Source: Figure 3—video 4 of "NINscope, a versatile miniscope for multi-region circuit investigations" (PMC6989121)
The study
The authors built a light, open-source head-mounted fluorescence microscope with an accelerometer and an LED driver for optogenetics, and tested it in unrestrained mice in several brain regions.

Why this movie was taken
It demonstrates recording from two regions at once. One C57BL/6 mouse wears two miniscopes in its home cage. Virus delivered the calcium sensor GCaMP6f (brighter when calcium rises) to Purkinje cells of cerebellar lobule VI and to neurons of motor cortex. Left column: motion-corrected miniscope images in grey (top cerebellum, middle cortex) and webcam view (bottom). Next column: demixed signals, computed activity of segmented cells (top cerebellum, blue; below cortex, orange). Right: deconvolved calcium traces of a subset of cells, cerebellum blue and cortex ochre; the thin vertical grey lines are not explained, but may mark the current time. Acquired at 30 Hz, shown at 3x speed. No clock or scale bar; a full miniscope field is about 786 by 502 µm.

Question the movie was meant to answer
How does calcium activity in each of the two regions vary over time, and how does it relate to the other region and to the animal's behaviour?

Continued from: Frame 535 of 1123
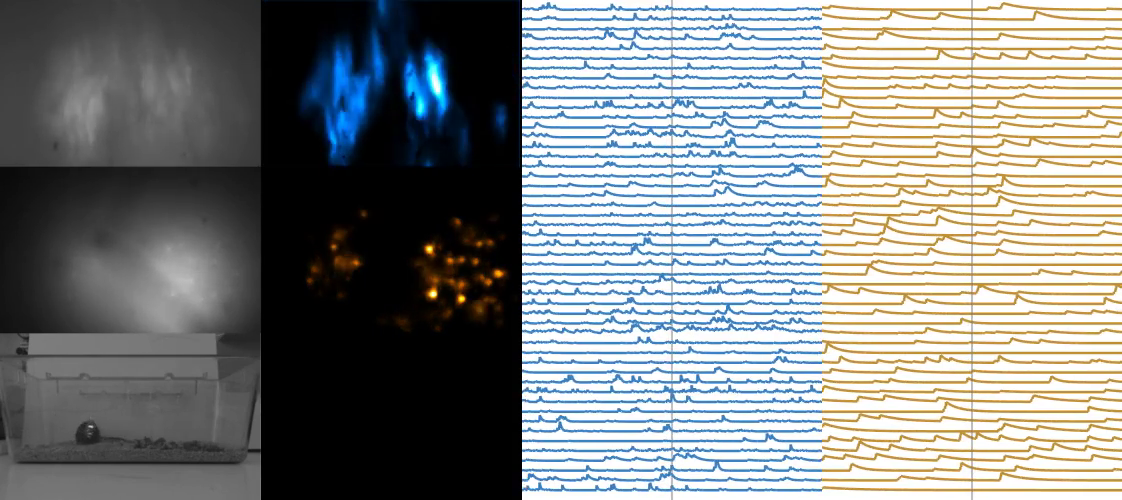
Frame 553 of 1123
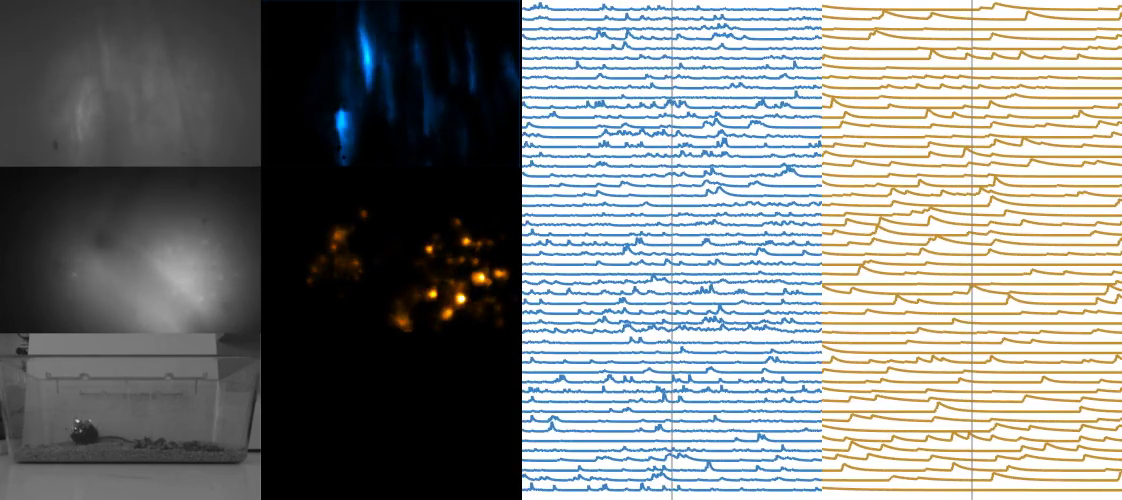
Motor cortex recruits a local ensemble as the mouse unfolds from its compact posture, while lobule VI drops sharply from its broad response. Both large Purkinje groups collapse first, around the time the mouse lifts its foreparts. The squared-off bundle then flares again, a thin central strip brightens and fades, and a strip beside the collapsing group, further along the bands, outlasts most others. Renewed climbing-fibre input to a few cells probably sustains these signals, since passive calcium clearance could not make them rise.

In cortex, several neurons of the denser cluster step up just after the lift. A patch at the cluster's margin peaks and fades, and a cell near its outer edge strengthens last, as the mouse lowers and lengthens its body. The sparser cluster barely changes, so recruitment is confined to one side.

Cortical cells have joined during a cerebellar fall before, including at the lift of the last rear. This repeat fits successive phases of a posture change, but the earlier reversed order still argues against a fixed lag.

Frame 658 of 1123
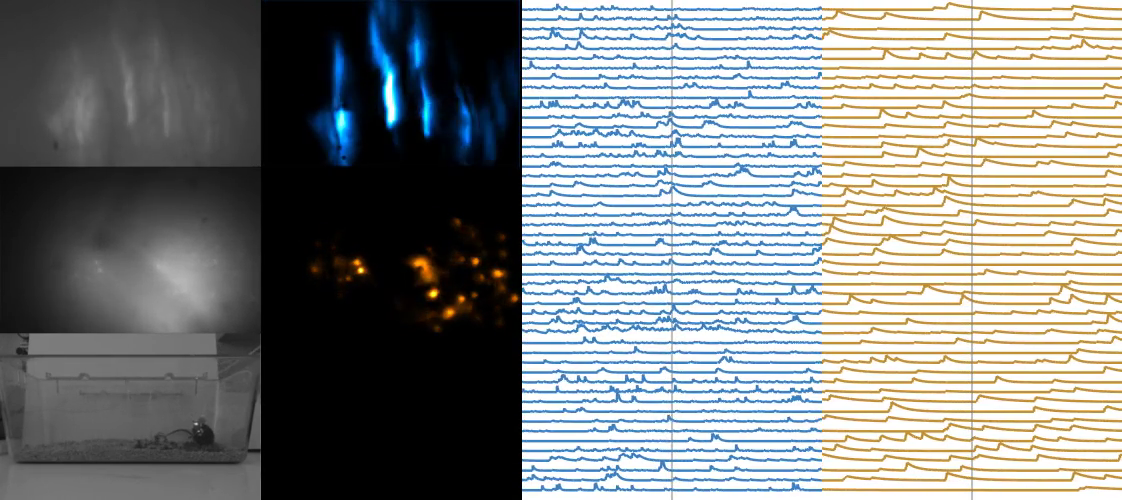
Motor cortex reaches its strongest summed activity so far as the mouse crosses the cage, while lobule VI responds at departure, again mid-crossing, falls nearly silent, and surges at the far end. Many Purkinje strips brighten as the mouse sets off, as at two earlier departures, which strengthens that link. One group of strips flares again as the animal walks on after a brief halt, but all are dim on arrival, so continued walking does not sustain the response.

In cortex, cells in both clusters step up at that halt and then climb together through the second half of the crossing, peaking shortly before the mouse stops, bright enough to show unprocessed. Renewed stepping, braking or head movement could drive this. Most then decay slowly, though a diffuse patch on the denser cluster's inner margin strengthens late.

With the mouse now compact and almost motionless at the end, a far-side Purkinje band brightens first. Central strips and the squared-off bundle join, and the central strips dominate as the far side fades, probably through successive climbing-fibre volleys. The cortical peak comes as Purkinje activity falls toward its trough, which argues against simple co-activation of whole populations, although their rises overlapped mid-crossing.

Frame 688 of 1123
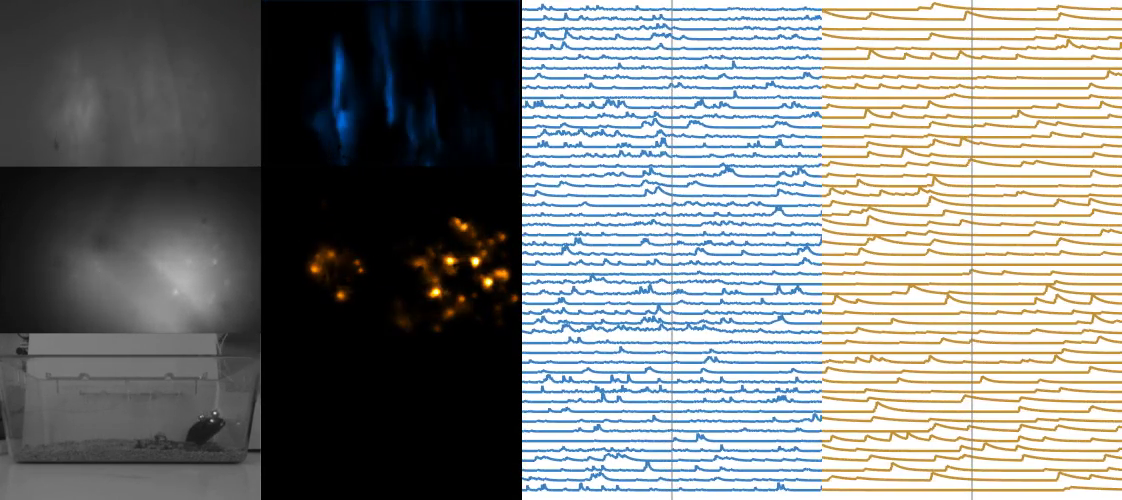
Motor cortex builds an ensemble as the mouse rises from its compact posture into another rear, while a broad Purkinje response first persists and then collapses with the lift, much as at the previous rear. In cortex, a neuron at the denser cluster's margin brightens while the mouse is still low. A strong cell within that cluster and one in the sparser cluster follow, also before it visibly lifts. Further cells on the inner side join around the lift and full height, while the diffuse inner patch fades and a patch in the sparser cluster strengthens last, as the mouse comes down. The similar order strengthens the idea that some cells help prepare the rear, though the rears remain few.

In lobule VI, most strips stay bright until just before the lift and then dim to a low level, lowest as the mouse descends. The squared-off bundle flares as the animal rises, then fades; a thin strip along the same band rises during the descent. Fresh local climbing-fibre input probably drives both. Broad Purkinje activity preceded this rear and the last one but not the first, and it also occurs without rearing, so it is not a reliable preparatory signal. Low activity while upright is more consistent.

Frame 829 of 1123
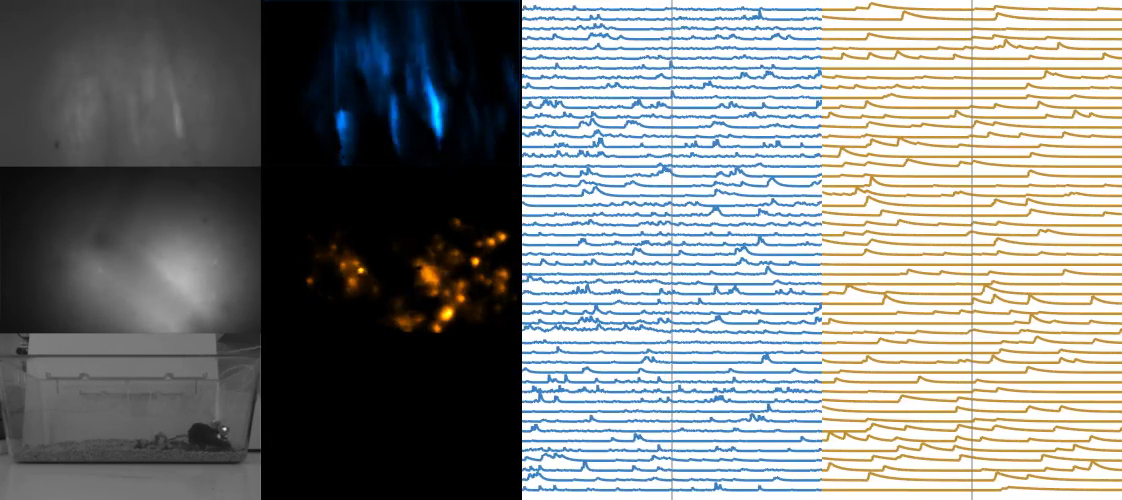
Motor cortex runs down after the rear while the mouse holds a half-raised lean and then settles into a nearly motionless crouch; it later recruits a largely different ensemble in two steps, each overlapping a Purkinje response. The rearing-associated cortical cells dim gradually in both clusters, as expected if spiking drops and GCaMP6f decays slowly. Over the same decline, Purkinje activity spreads and narrows through changing strips, then peaks in the squared-off bundle with a few thin strips. Those renewed rises probably reflect local climbing-fibre volleys during a crouch with little cortical recruitment.

With cortex near its lowest, the sparser cluster rises first, before visible movement. The mouse then lowers its head, one group of Purkinje strips surges abruptly, and the denser cluster climbs. Both regions subside as the animal turns. They rise together again as it turns back and stretches forward: several strips brighten while neurons at the denser cluster's margin and its diffuse inner patch strengthen further, and one Purkinje strip flares at the end, clear even in the unprocessed image. Posture changes may engage both regions, though the early cortical rise needs another cause or a hidden movement. These joint rises show that the regions can co-activate, without making it their rule.

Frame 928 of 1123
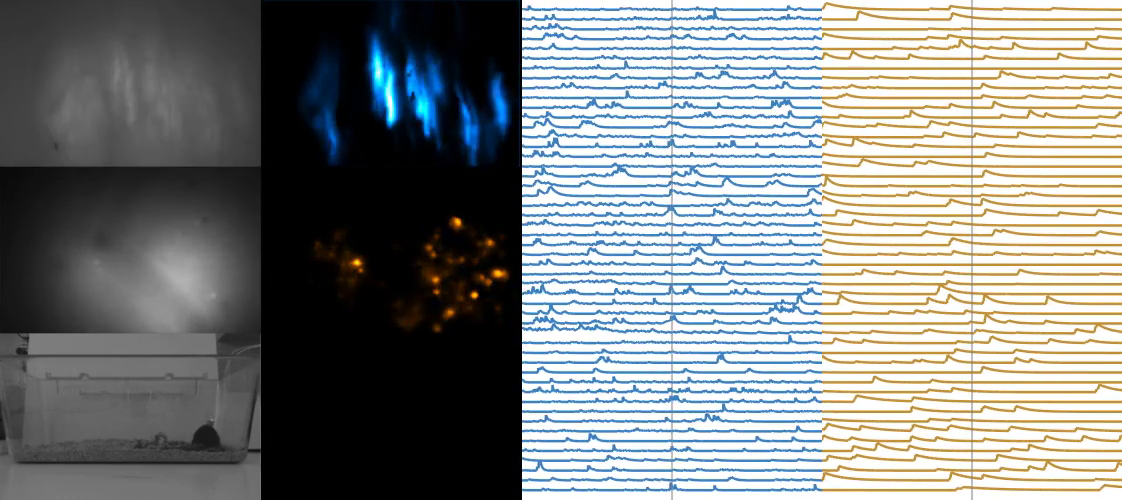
Motor cortex recruits each of its clusters in turn as the mouse changes posture at the cage end, and lobule VI then surges after falling nearly silent. As the mouse gathers up and turns from its extended posture, the squared-off Purkinje bundle and a strip further along the bands flare, probably from local climbing-fibre volleys, then fade. The sparser cortical cluster dims while several neurons in the denser one strengthen. When the mouse lengthens again, the sparser cluster rises abruptly as a group, visible even unprocessed, suggesting near-synchronous spike bursts. An inner neuron of the denser cluster strengthens as the mouse becomes compact; most cortical cells then decay, with one small further rise in the sparser cluster.

Just after that, with the mouse compact and almost motionless, Purkinje strips begin to brighten from near their lowest level, and central, far-side and some edge strips then light up together, probably through widespread olivary volleys. Cortex fades through the surge, so the co-activation seen last time does not repeat. Broad Purkinje responses have now recurred in compact, still postures, but a small hidden movement, rather than the posture itself, could trigger them.

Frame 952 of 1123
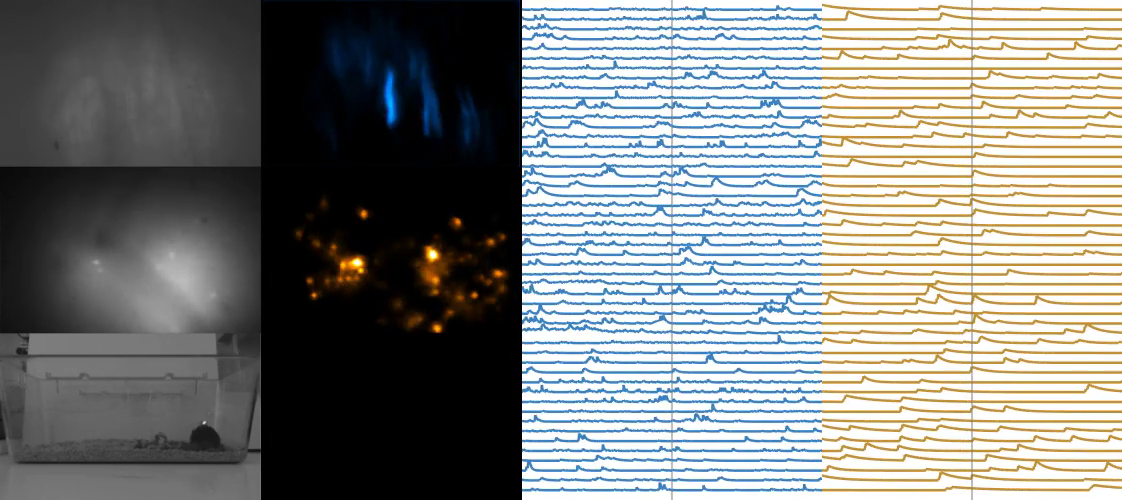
Motor cortex fires a strong burst across parts of both clusters as the broad Purkinje response subsides. In lobule VI, strips toward both edges of the field fade progressively. One central strip stays bright and partly recovers while most others decline, probably through renewed climbing-fibre input to a few cells.

In cortex, a second neuron beside the brightest cell of the sparser cluster rises first, and the signal then plateaus. Several cells there and the diffuse inner patch of the denser cluster then step up abruptly, followed by peripheral neurons of the sparser cluster. Many traces rise at the current-time line and both sites brighten unprocessed, so near-synchronous spike bursts are likely. Outer cells of the denser cluster change little, so the burst selects a subset.

The mouse stays at the end wall, shifting its head and body slightly before drawing compact again, so a small postural movement may engage this ensemble. Cortical recruitment during a Purkinje decline has now recurred several times, but the earlier joint and reversed rises still argue against a fixed sequence.

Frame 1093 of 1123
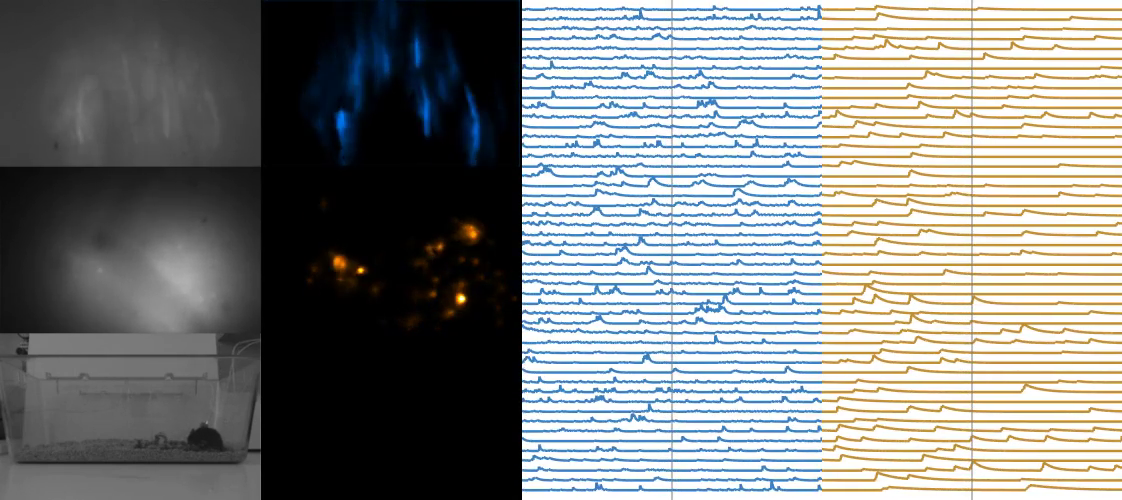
The motor cortex burst gives way to successive ensembles while lobule VI cycles through Purkinje groups, and both regions then become quiet together in a nearly motionless mouse. One dendritic bundle flares first and fades. A central strip then takes over, bright enough to show unprocessed, and falls dim as a far-side group and a separate strip near the other edge light up together. Each group rises as another falls, so fresh climbing-fibre volleys probably recruit them in turn. Most strips then fade to a low level, with a small recovery at the end.

In cortex, the sparser cluster dims first while neurons at the denser cluster's margin, then outer cells, step up. Inner neurons of that cluster later rise abruptly together with the central Purkinje strip, doubling the cluster's signal, as the mouse shifts its head and body. Most cells then decay to the lowest cortical level yet. Finally a close pair in the sparser cluster, a marginal neuron and a diffuse outer patch brighten, just after the small Purkinje recovery.

The mouse stretches along the bedding, becomes compact again without walking and then hardly moves. Joint rises and joint quiet alternate with separate turnover, which argues against simple whole-population coupling.

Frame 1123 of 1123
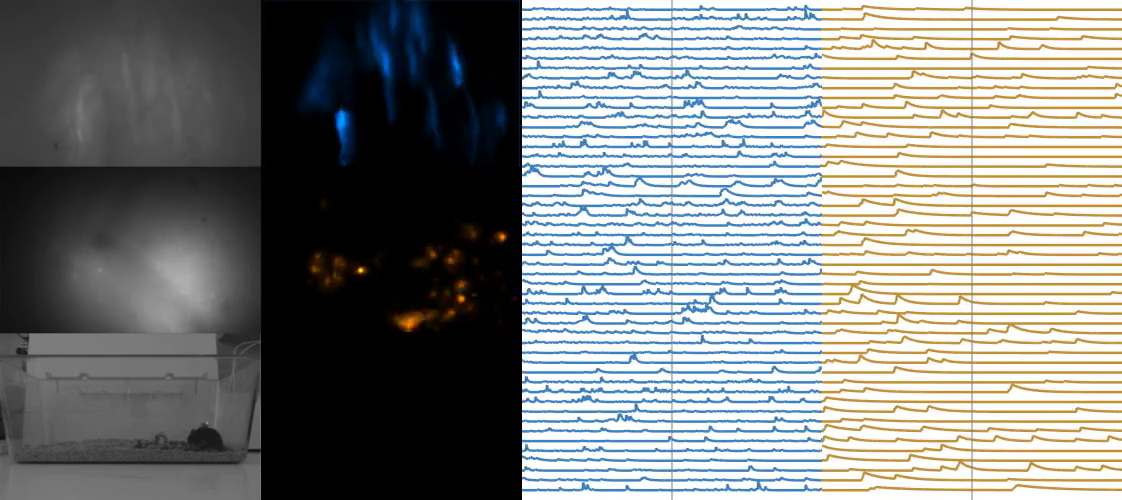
Lobule VI stays subdued apart from one persistent Purkinje group and then rises modestly, and motor cortex recruits a new ensemble almost at once. Most strips dim first while the squared-off bundle stays bright; a far-side strip flares and decays. Several central and outlying strips then light up abruptly together, nearly doubling the summed signal, though only to a level usual in this movie, and begin to dim within a few frames. A near-synchronous climbing-fibre volley to part of the field probably explains this.

In cortex, the close pair in the sparser cluster peaks and decays, and two neurons briefly join the bright marginal cell. At the very end, a diffuse patch at the denser cluster's margin, a field-edge neuron and several cells of that cluster step up, beginning within a few frames of the Purkinje peak while it is still only starting to fade.

The mouse stays almost motionless, so neither response requires visible movement. The two rises are too close to order, and clear sequences have run both ways earlier. Across the movie, the regions sometimes engage around the same behaviours, without a fixed whole-population sequence.

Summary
Lobule VI and motor cortex form a loop: cortex reaches the cerebellum mainly through the pons and, via a midbrain relay, the inferior olive, and the cerebellar nuclei reach cortex through the thalamus [PMC13570928]. GCaMP6f showed different dynamics at the two ends. Times are frame numbers, as the movie carries no clock.

Purkinje dendrites lit up in parasagittal groups that switched quickly, from local bundles to broad surges (15, 37, 87, 391–407, 448, 485, 535, 658, 799, 927), probably through climbing-fibre volleys. Broad responses accompanied walking departures (87, 391–407, 569) but also occurred in a stationary mouse (15, 37, 448, 927).

Cortical neurons stepped up in changing subsets of two clusters and decayed slowly. Strong recruitment came with a turn (85), a cage crossing (583–603, the cortical maximum), three rears (325–341, 449–475, 661–685) and small posture shifts (947–952). Lobule VI was subdued or falling while the mouse was upright in all three rears. Near the end the mouse hardly moved and both regions became quiet (1079–1087) before partial recovery.

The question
The movie answers partly. It shows clearly how each region varies: Purkinje signals typically halve in about 6 frames and cortical ones in about 24, though the demixing model shapes both.

The relation between regions is variable. Their summed signals are almost uncorrelated (r about -0.1, no more than chance). Cortex rose as Purkinje activity fell (411–418, 947–952), before a Purkinje surge (81–87, 431–445), and with one (799–803, 819–829, 1021–1025). A fixed whole-population lag is therefore unlikely, though coupling between particular cells remains possible.

Behaviour is related differently in each. Summed cortical activity followed how much the mouse was moving (r about 0.4, more than chance) and was about half as high in still periods; summed Purkinje activity did not (r near 0). Purkinje surges instead marked particular moments, such as departures, and some still periods. Turning predicted neither response consistently (85, 201–215, 509–535). One mouse, few bouts and a coarse webcam view prevent causal conclusions.

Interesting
1. Before the second and third rears, some cortical neurons brightened while the mouse was still low and Purkinje activity was broad (449–461, 661–669). The first rear began from a nearly silent lobule VI (325–341), and its cortical rise came mostly while upright. Cortical preparation is possible, but Purkinje surges are not required. Confidence is low: three events, and hidden movement is possible. Test by aligning many rears to accelerometer and limb-tracking data, then silencing motor cortex optogenetically before onset.

2. A squared-off Purkinje bundle near one edge of the field often stayed bright while others faded (448, 535, 674, 1093–1123). It holds at least two neighbouring parts that were mostly active at different times (r about 0.2), so it is probably not one synchronous microzone. Repeated olivary input is possible, but its long bright periods also leave room for slow, out-of-focus or other cellular signals. Test with two-photon imaging, zebrin mapping and olivary tracing.

3. Some broad Purkinje surges began in a nearly motionless mouse (15, 37, 653–658, 927), and one started several frames before it moved on (387–393). They may reflect postural adjustment, movement preparation or internally generated olivary synchrony. Confidence is low, because the webcam hides small movements. Test with close-up video and electromyography, comparing surge rates in truly motionless periods.

